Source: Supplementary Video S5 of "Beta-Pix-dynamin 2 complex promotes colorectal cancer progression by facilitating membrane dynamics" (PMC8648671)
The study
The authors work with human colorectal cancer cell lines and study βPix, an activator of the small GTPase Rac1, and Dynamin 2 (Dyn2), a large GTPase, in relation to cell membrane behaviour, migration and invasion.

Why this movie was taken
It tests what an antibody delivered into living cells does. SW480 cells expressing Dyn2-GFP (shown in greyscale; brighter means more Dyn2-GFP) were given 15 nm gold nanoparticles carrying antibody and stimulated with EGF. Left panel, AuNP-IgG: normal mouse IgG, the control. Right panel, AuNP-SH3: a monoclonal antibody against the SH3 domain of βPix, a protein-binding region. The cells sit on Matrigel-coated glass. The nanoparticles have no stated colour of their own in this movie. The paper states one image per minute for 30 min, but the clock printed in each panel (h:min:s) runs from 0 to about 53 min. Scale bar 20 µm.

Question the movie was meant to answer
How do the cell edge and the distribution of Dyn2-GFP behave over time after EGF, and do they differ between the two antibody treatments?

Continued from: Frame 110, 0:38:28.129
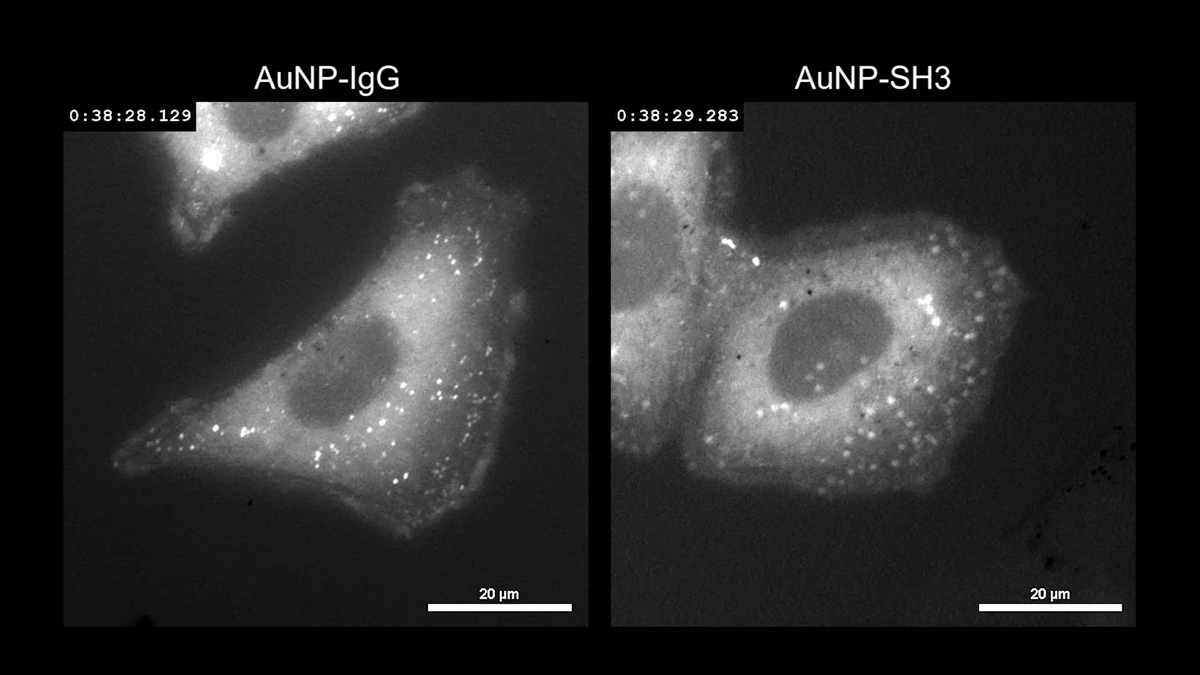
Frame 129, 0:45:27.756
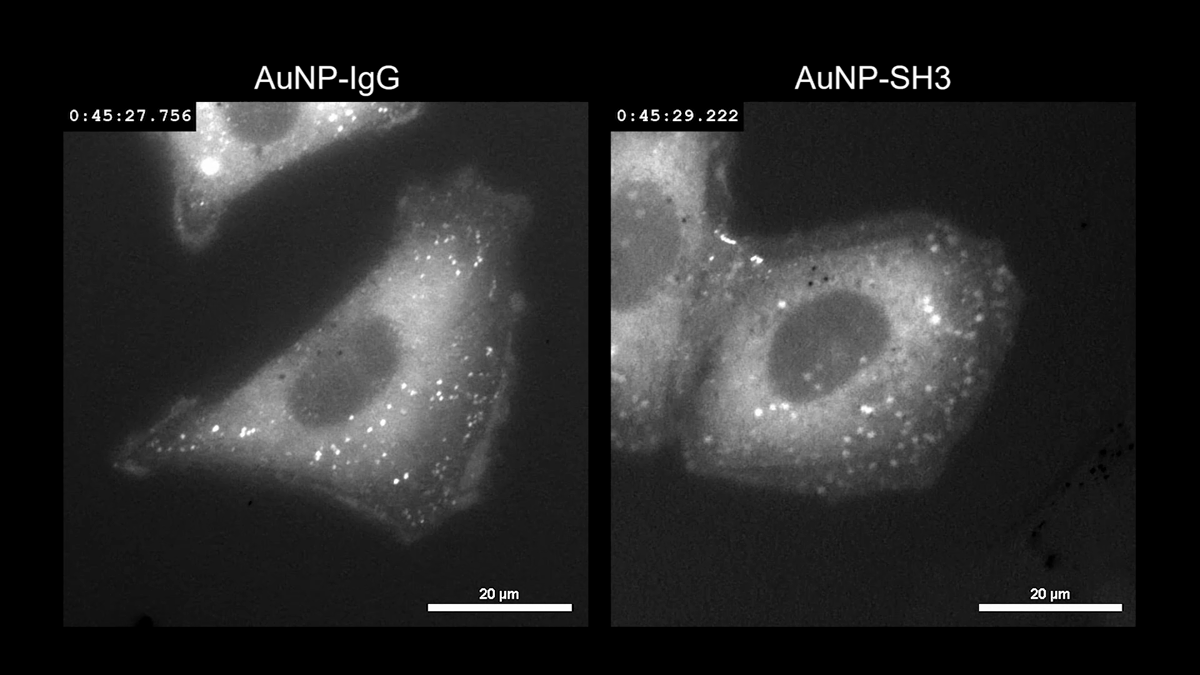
Dyn2 at the cell-cell contact stays on two structures, and both lengthen again. The neighbour-side bar stretches from about 2.4 to 3.4 µm by 42 minutes, bends, and remains a line; the other, compact until about 40 minutes, elongates and ends as a small bent bar. Its condensation was therefore reversible, favouring flexible folds or tubules over single vesicles.

The SH3-antibody cell's upper lamella holds a nearly constant width of about 4 µm, so protrusion and withdrawal are balanced there. Close to the contact, the thick cytoplasm behind it gains a sharper border, leaving the lamella as a clear dim band. Near the outer margin, Dyn2 spots beside the large cluster form a curved string for several minutes, then become less continuous; scission is not resolved.

The IgG cell's flank develops a brighter ridge, probably folded membrane, and its neighbour's ruffled lobe smooths into a rim-bright tip. Most large puncta persist, without a clear treatment difference.

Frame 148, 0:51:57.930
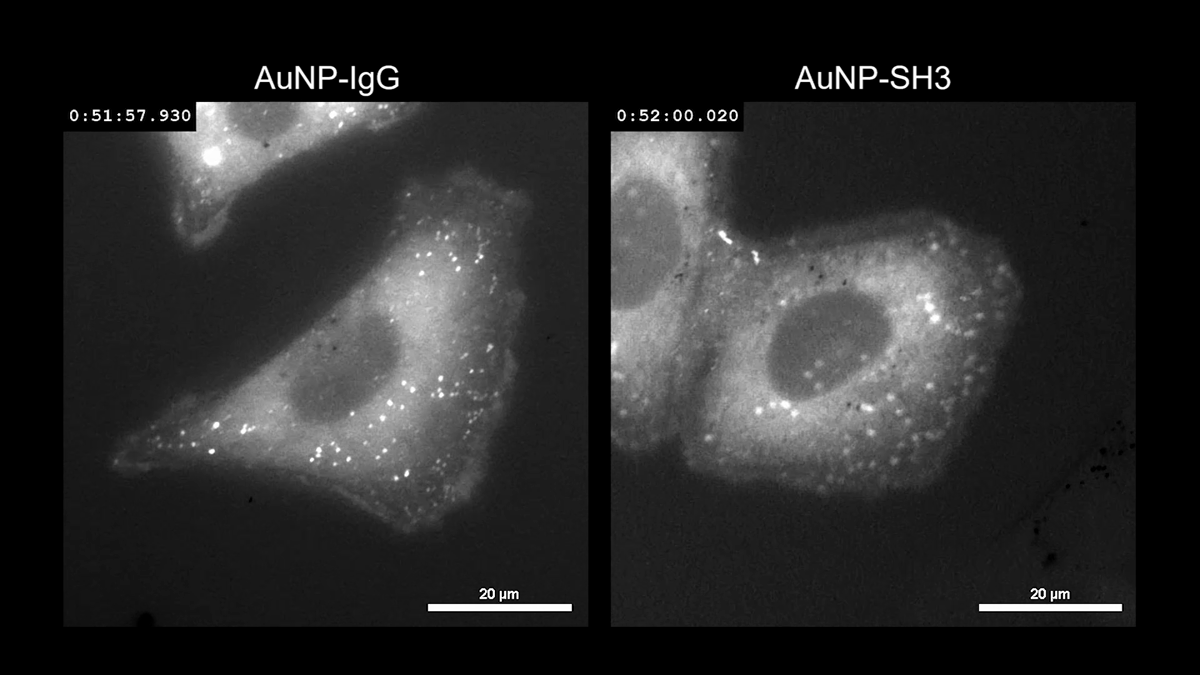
The IgG cell gathers Dyn2 at a new site in its tail. No bright spot is there until about 49.5 minutes; a punctum then appears, brightens over about a minute, and by 51 to 52 minutes is among the brightest in the tail, while the row of puncta beside it barely changes. It stays within about a micrometre, so recruitment to a fixed site is more likely than a passing carrier, though a vesicle rising into focus would look similar. This is a slower build-up than a single clathrin scission burst.

A large Dyn2 punctum beside the SH3-antibody cell's nucleus, bright until about 49.5 minutes, loses about a third of its excess signal within a minute and a half and stays dim. Even long-lived sites can therefore probably lose Dyn2; a local focus shift is possible.

Dyn2 at the cell-cell contact still holds its two structures. The neighbour-side bar stays a short, slightly kinked line, while the other gathers by about 49.5 minutes, then swings until it points inward from the junction's exposed margin. Its survival through repeated bending further favours a flexible fold or tubule.

The SH3-antibody cell keeps its thin upper lamella, and the neighbour's curved flap beside the contact flattens. In the IgG cell, the flank ridge loosens into an uneven sheet, and the lower corner blunts. The movie shows no clear treatment difference in edge activity or Dyn2 distribution.

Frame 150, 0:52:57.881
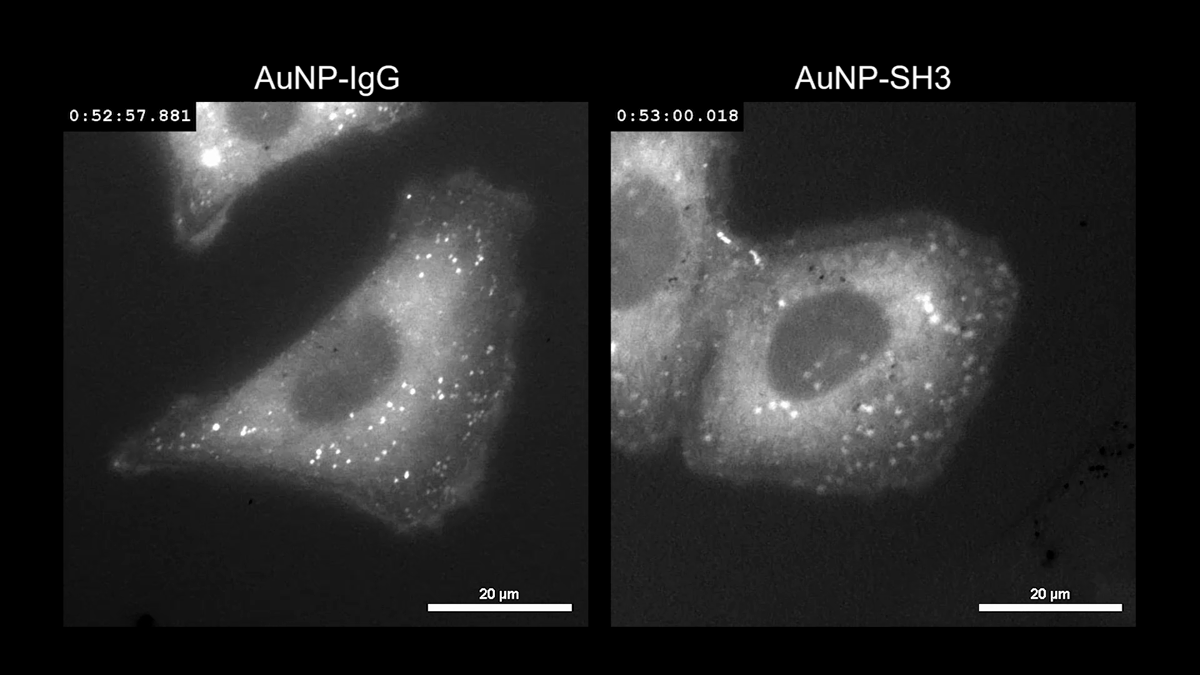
Dyn2 puncta turn over in both directions in the last minute. In the IgG cell, the newly formed tail punctum loses about a third of its signal in half a minute and is nearly gone half a minute later, so that site gained and lost Dyn2 in roughly three minutes. Meanwhile a dim spot at the corner of its end lamella becomes a sharp, bright punctum within half a minute and is still bright half a minute later, while nearby puncta barely change. Endocytic or other membrane sites gathering and then releasing dynamin would fit both, though vesicles crossing focus would look similar, and the movie ends before the second one's fate is known. In the SH3-antibody cell, the dimmed punctum beside the nucleus returns to its earlier brightness in the final image, so its fading was a reversible loss or a brief focus shift. Quick changes therefore occur alongside the long-lived puncta under both treatments.

In the SH3-antibody cell, the inward-pointing Dyn2 structure at the contact lengthens into a small bent line while the neighbour-side bar stays short, again as a flexible fold or tubule might. The large cluster beside the nucleus looks more joined.

Both main cell margins hold their shape, so the movie closes with edge motility and Dyn2 puncta retained under both treatments. With one main cell each, a subtle antibody effect cannot be excluded.

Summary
These SW480 cells hold Dyn2 as a cytoplasmic pool and as membrane-associated puncta. EGF normally activates Rac1, partly through βPix, to drive actin-rich lamellipodia and ruffles. Over 53 minutes neither main cell visibly migrates, but both remodel their edges locally and raise small ruffles. The SH3-antibody cell has a ridge on its upper margin at clock zero that folds back by 3 minutes, another near the contact at 4 to 6 minutes and a third that moves rearward from about 33 minutes; its upper lamella stays about 4 µm wide. The IgG cell ruffles at the tip of its end lamella at 2 to 7 minutes, thins that lamella by 12 minutes, and later raises folds along its lamella and flank. Many large Dyn2 puncta stay near their original sites throughout, as long-lived or reused structures would. Others change: two Dyn2 structures at the SH3-antibody cell's contact bend, lengthen and condense, and a punctum in the IgG cell's tail forms and vanishes within about three minutes at the end.

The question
The movie answers this partly. Both edges protrude, ruffle and withdraw, and both cells keep abundant Dyn2 puncta, but no treatment difference is established. Averaged along the free edge, the margin shifts by about 0.3 µm over 5 minutes in the IgG cell and 0.25 µm in the SH3-antibody cell, only slightly above the jitter between adjacent images. By the same measure, a control cell in a companion movie of this study, with a different label, shifts by about 0.6 µm over 5 minutes and 2 µm over 20. Neither cell here therefore shows strong, sustained protrusion, so there is little response in the control for the antibody to suppress. The IgG cell has a more scalloped, ridged edge and the SH3-antibody cell a smoother one from the start; this could be an early antibody effect or cell-to-cell variation. Dyn2 puncta in the SH3-antibody cell become broader and blurrier from about 12 minutes while those in the IgG cell stay sharp, which focus drift probably explains, so their fading is not good evidence of an effect. There is one main cell per treatment, and EGF addition is unmarked.

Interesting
First, Dyn2 at the SH3-antibody cell's contact sits on two short bars from clock zero. The longer one stretches to about 3.5 µm, folds and shortens to half that, repeatedly and without visible breakage. It may coat a flexible tubule or membrane fold under junctional tension. I am confident of the reshaping, less so of its identity. Membrane and junction markers with super-resolution imaging, then myosin inhibition, would test this; contacts in IgG cells are needed for comparison.

Second, most large puncta persist while a few appear or fade within a few minutes, suggesting two Dyn2 populations. Elsewhere, Dyn2 sits in both ordinary coated pits and larger flat plaques (PMC5511353). Confidence is moderate, because focus changes can mimic turnover, and one punctum near the SH3-antibody cell's nucleus dimmed and then recovered. Fast TIRF imaging with clathrin and endosome markers, plus photobleaching recovery, could separate stable structures from steady Dyn2 exchange.

Third, dark specks lie near the nucleus in both main cells, from the start in the IgG cell and gathered by about 18 minutes in the SH3-antibody cell. Similar specks stand out beyond the SH3-antibody cell, apparently around the nucleus of a neighbour without Dyn2-GFP. Dark spots where there is no GFP to exclude suggest something that blocks light, so they could be gold-loaded endosomes, which would leave some antibody unable to reach cytosolic βPix. Confidence is low to moderate. Labelled antibody, a lysosome marker, electron microscopy and a cytosolic-delivery assay would test it.

